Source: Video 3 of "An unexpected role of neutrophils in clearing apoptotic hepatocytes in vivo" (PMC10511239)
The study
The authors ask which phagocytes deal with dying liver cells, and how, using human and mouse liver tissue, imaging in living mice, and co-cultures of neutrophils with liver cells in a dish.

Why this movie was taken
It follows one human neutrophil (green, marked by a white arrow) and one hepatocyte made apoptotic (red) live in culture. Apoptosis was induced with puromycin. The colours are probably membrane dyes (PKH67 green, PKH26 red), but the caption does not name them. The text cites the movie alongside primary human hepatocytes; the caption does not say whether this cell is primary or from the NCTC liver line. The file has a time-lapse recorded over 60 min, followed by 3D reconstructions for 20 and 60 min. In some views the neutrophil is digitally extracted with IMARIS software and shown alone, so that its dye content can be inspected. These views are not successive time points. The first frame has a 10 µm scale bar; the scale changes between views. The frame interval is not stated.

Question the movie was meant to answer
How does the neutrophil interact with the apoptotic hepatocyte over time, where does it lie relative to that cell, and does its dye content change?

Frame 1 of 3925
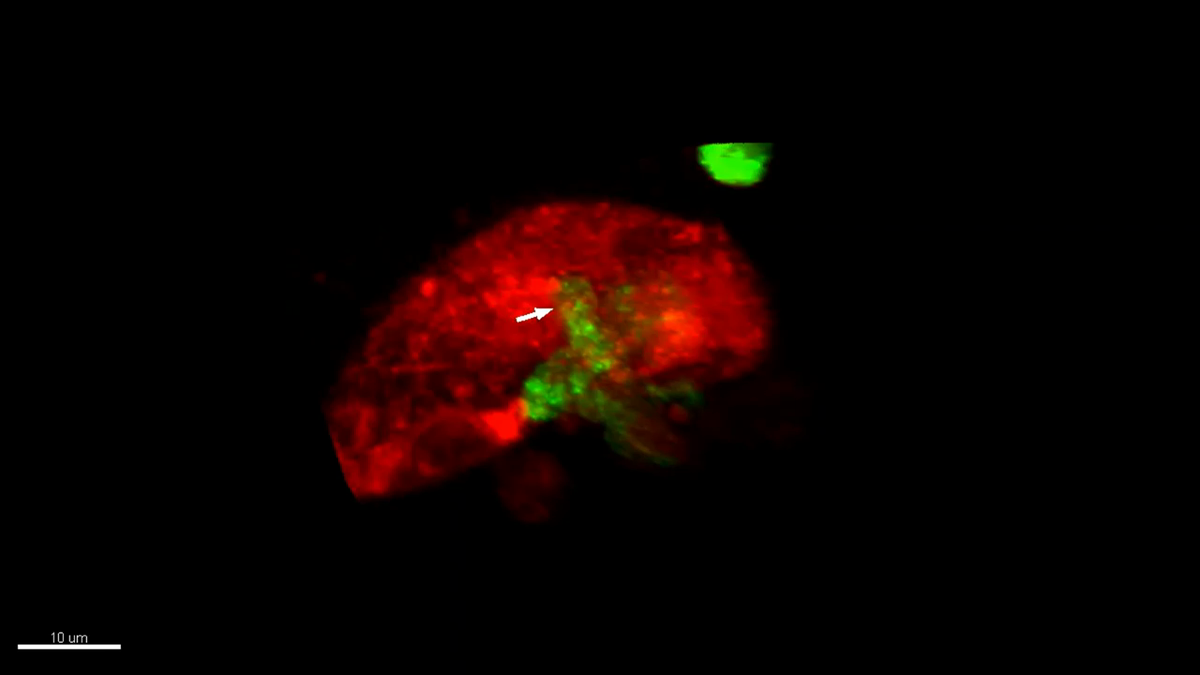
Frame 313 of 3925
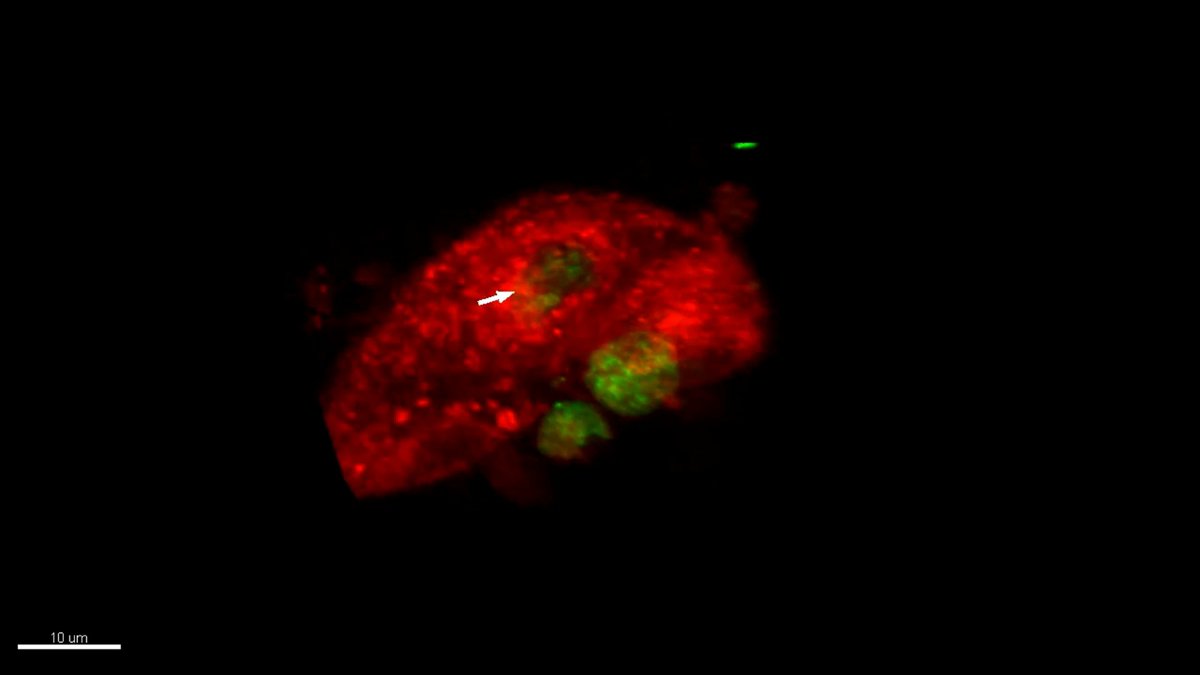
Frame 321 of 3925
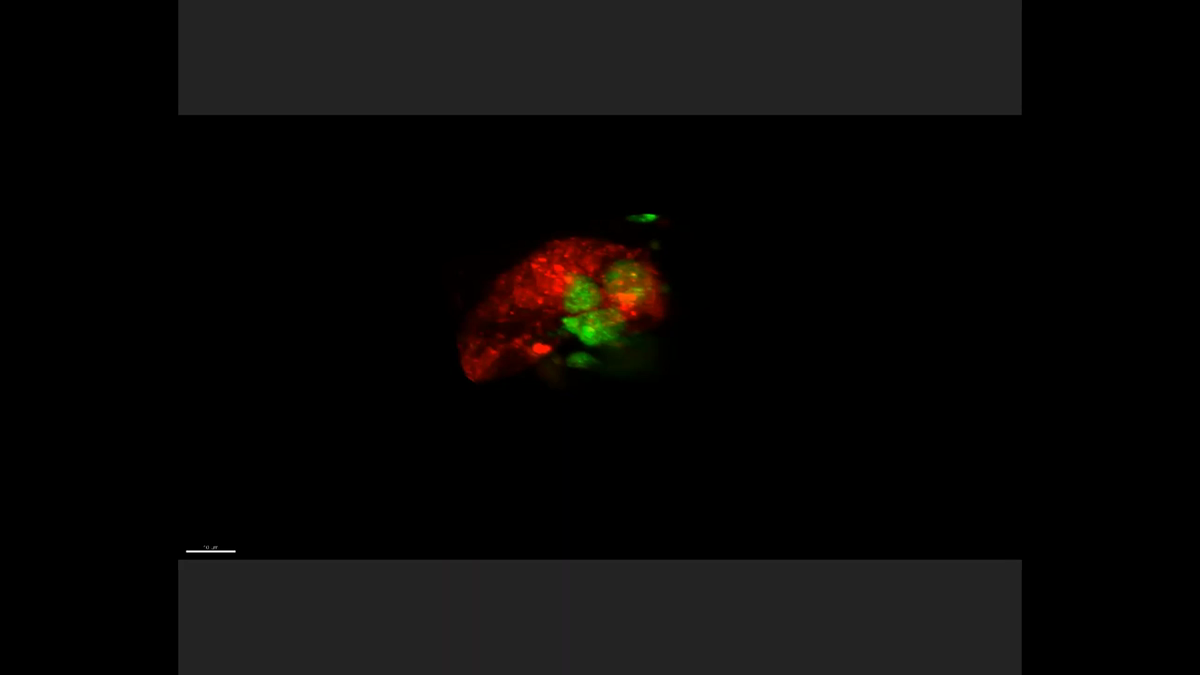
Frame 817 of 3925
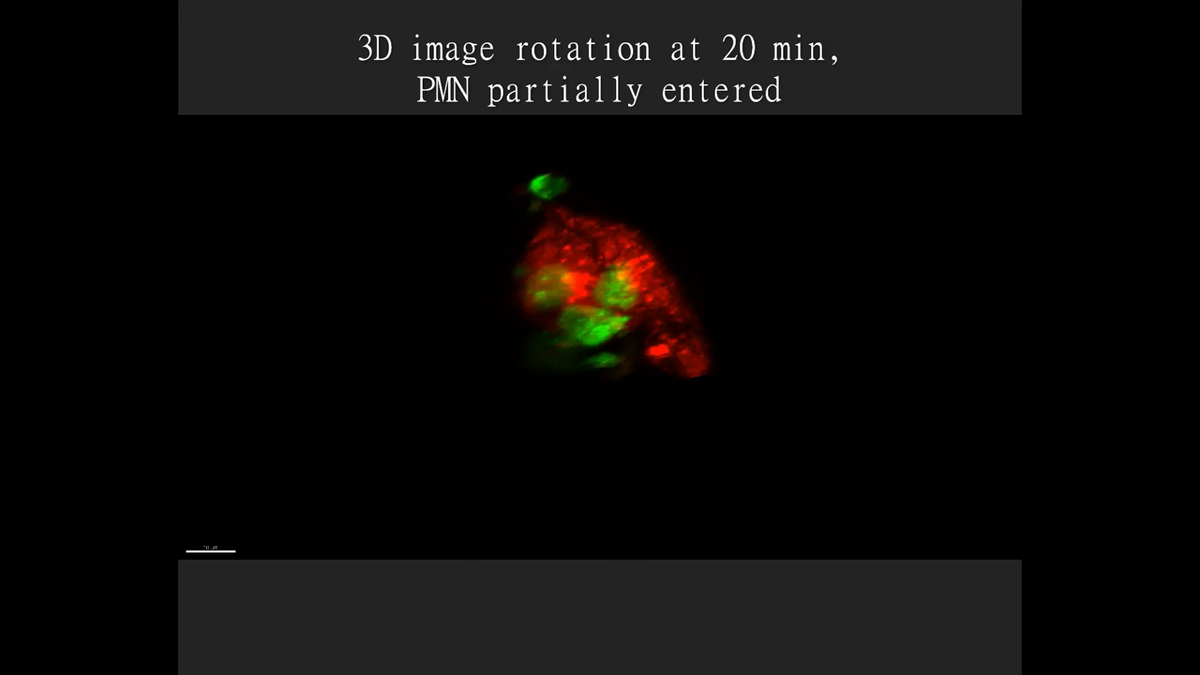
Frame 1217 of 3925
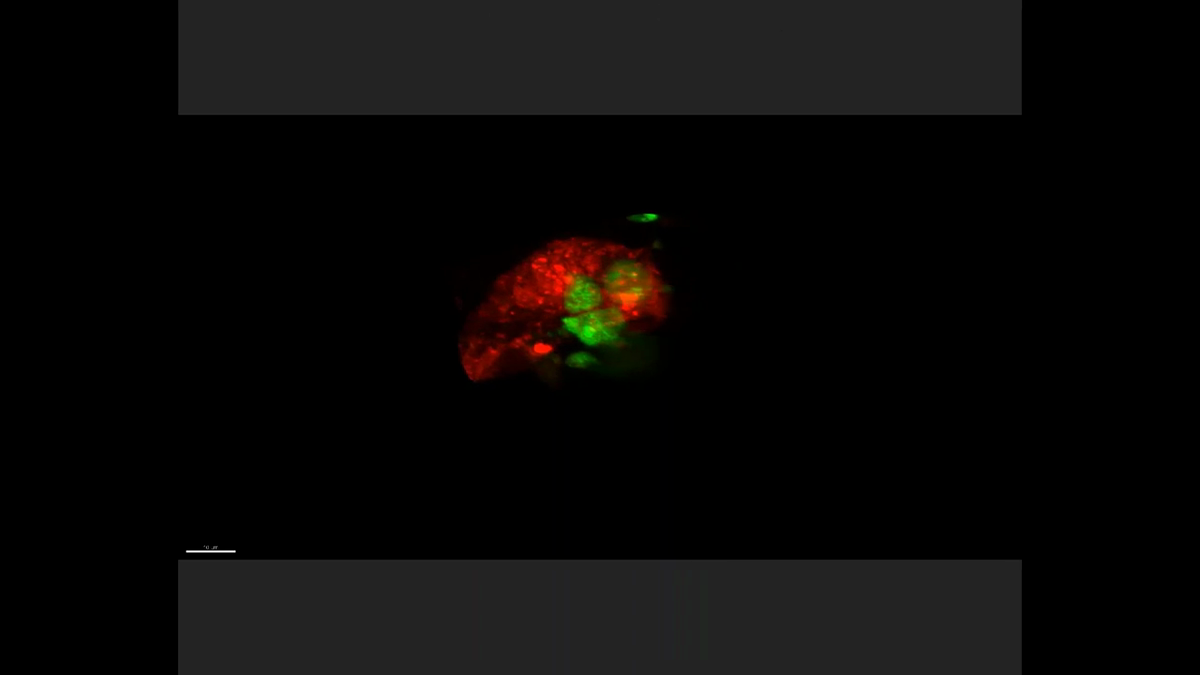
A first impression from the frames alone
A detached body carries both dyes away from the main hepatocyte. At frame 225 an angular body, roughly the size of a neutrophil, shows hepatocyte and neutrophil dye together, well outside the main hepatocyte outline. It is not seen at frames 1 or 113, and only faint hepatocyte-dye specks lie there at 313. The notes do not mention it. The main hepatocyte cannot supply the overlap here, so this may be better evidence of material transfer than the marked cell. It could be a neutrophil leaving with hepatocyte membrane, or a hepatocyte fragment with neutrophil dye attached. It could also be a neutrophil passing over debris, since faint specks lie nearby in other frames.

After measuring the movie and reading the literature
Two-colour body crosses the image edge briefly
In one movie, a small body with both the liver-cell and neutrophil colours appears beside the dying liver cell, but it comes in at the edge of the displayed volume and is last seen there, so it does not show material being carried away from that cell.

Two tests limit this report. Depth cannot be checked, because only projections and every seventh frame are available. And a shift test I added went partly against my preferred reading.

The observation holds, as one event in one movie. Beside the dying liver cell a body about the size of a neutrophil shows both dyes, in five of five kept frames from 211 to 239 and most clearly at 225. It is not a blend of neighbouring frames, and bleed-through is too weak to give its strong red with modest green.

The departure story does not hold. The angular side is a straight cut at nearly the same place in 218, 225 and 232. The body begins as a corner at that edge, reaches to about 1.2 um from the hepatocyte, and is last seen as a sliver at the edge. A gap separates the two in five of five frames, and the neighbouring hepatocyte area stays steady. A brief contact in omitted frames is not excluded, but an exit is seen in none.

Whether dye has been transferred is untested. The mix goes from mainly red (218, 225) to mainly green (232) to green (239), and a second object sits on the edge at 225. I favour, at 0.45, a loose red fragment with one or two neutrophils touching or overlapping it. At 302 another neutrophil is in the same corner while red specks stay behind, and the paper's own cultures have loose red bodies among green cells. Against this, at 218 the dyes correlate at 0.55, best at zero shift, and still at 0.34 after allowing for edge depth; red is higher where green is higher at 218 and 225. Red also comes and goes with green, unlike static debris. At 225 the correlation is best at a small shift, and at 232 it is gone. A neutrophil loaded with red (0.30) and a fragment bearing neutrophil dye (0.20) therefore stay open.

None of these would be new in kind. Exchange of the same two dyes between human neutrophils and partner cells is published, and neutrophil uptake of hepatocyte vesicles is reviewed. In the passages read, the source does not discuss this body, nor do the figures opened mark it. Its other movies cannot test it. I score it low: a real object, an unsupported reading, and a caution that colour overlap in such renderings is not by itself proof of uptake.

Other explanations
1. One neutrophil already carrying red membrane or fragments, about 0.30. For: size, shared rim, zero-shift correlation at 218. Against: mean R/G falls from 4.7 to 0.4 between 218 and 232, and a second object is present at 225; one cell would do this only if its red-free part alone stayed in the volume. 2. Red fragment with neutrophil dye attached or exchanged, about 0.20. For: red-dominant at 218-225 with patchy green that follows the red. Against: needs a separate green cell for 232-239. 3. Bleed-through or display artefact as the whole cause, about 0.05. The bright top-right neutrophil gives R 20-42 at G 148-236, so some red in bright green pixels, including at 302, may be bleed or compression; it cannot give R 62 at G 25. Red debris has G near 0. 4. Frame blending: rejected at 225. 5. Neutrophil leaving this hepatocyte with its membrane (a special case of 1): less than 0.05; seen in 0 of 5 kept frames.

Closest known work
Nearest opened: PMC4892539: human PMN (PKH-67) and T cells (PKH-26) exchange membrane on contact, about 15.7% of PMN taking T-cell dye, 8.9% of T cells taking PMN dye; same dyes, other partner, confocal on fixed cells. PMC10511239 (source, passages and figures opened): same culture, claims red uptake by the burrowed cell. PMC10787834 (review, opened): neutrophils engulf apoptotic vesicles from hepatocytes. Abstracts only: PMC9358840 (neutrophil trogocytosis), PMC5302790 (neutrophils can engulf apoptotic cells). Left as new: only that one two-colour body passed the corner of this movie, with unknown origin.

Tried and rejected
Blend of frames (rejected at 225). Bleed-through (too small for the oval, may contribute in bright green pixels). Shedding from the hepatocyte: always a gap, area steady. Clip edge against the hepatocyte's own cut: slopes differ (0.38-0.42 against 0.53-0.61) and that line lies about 45 px further left, so which face cuts the body is not settled. Void measurements: the boxes for mixed bodies in the 60-min rotation caught nothing, so the dim brownish bodies visible there were not measured. A red body at top right gave R 55-59 with G 8-29, but its box was not segmented and adjoins a green cell, so it is not used.

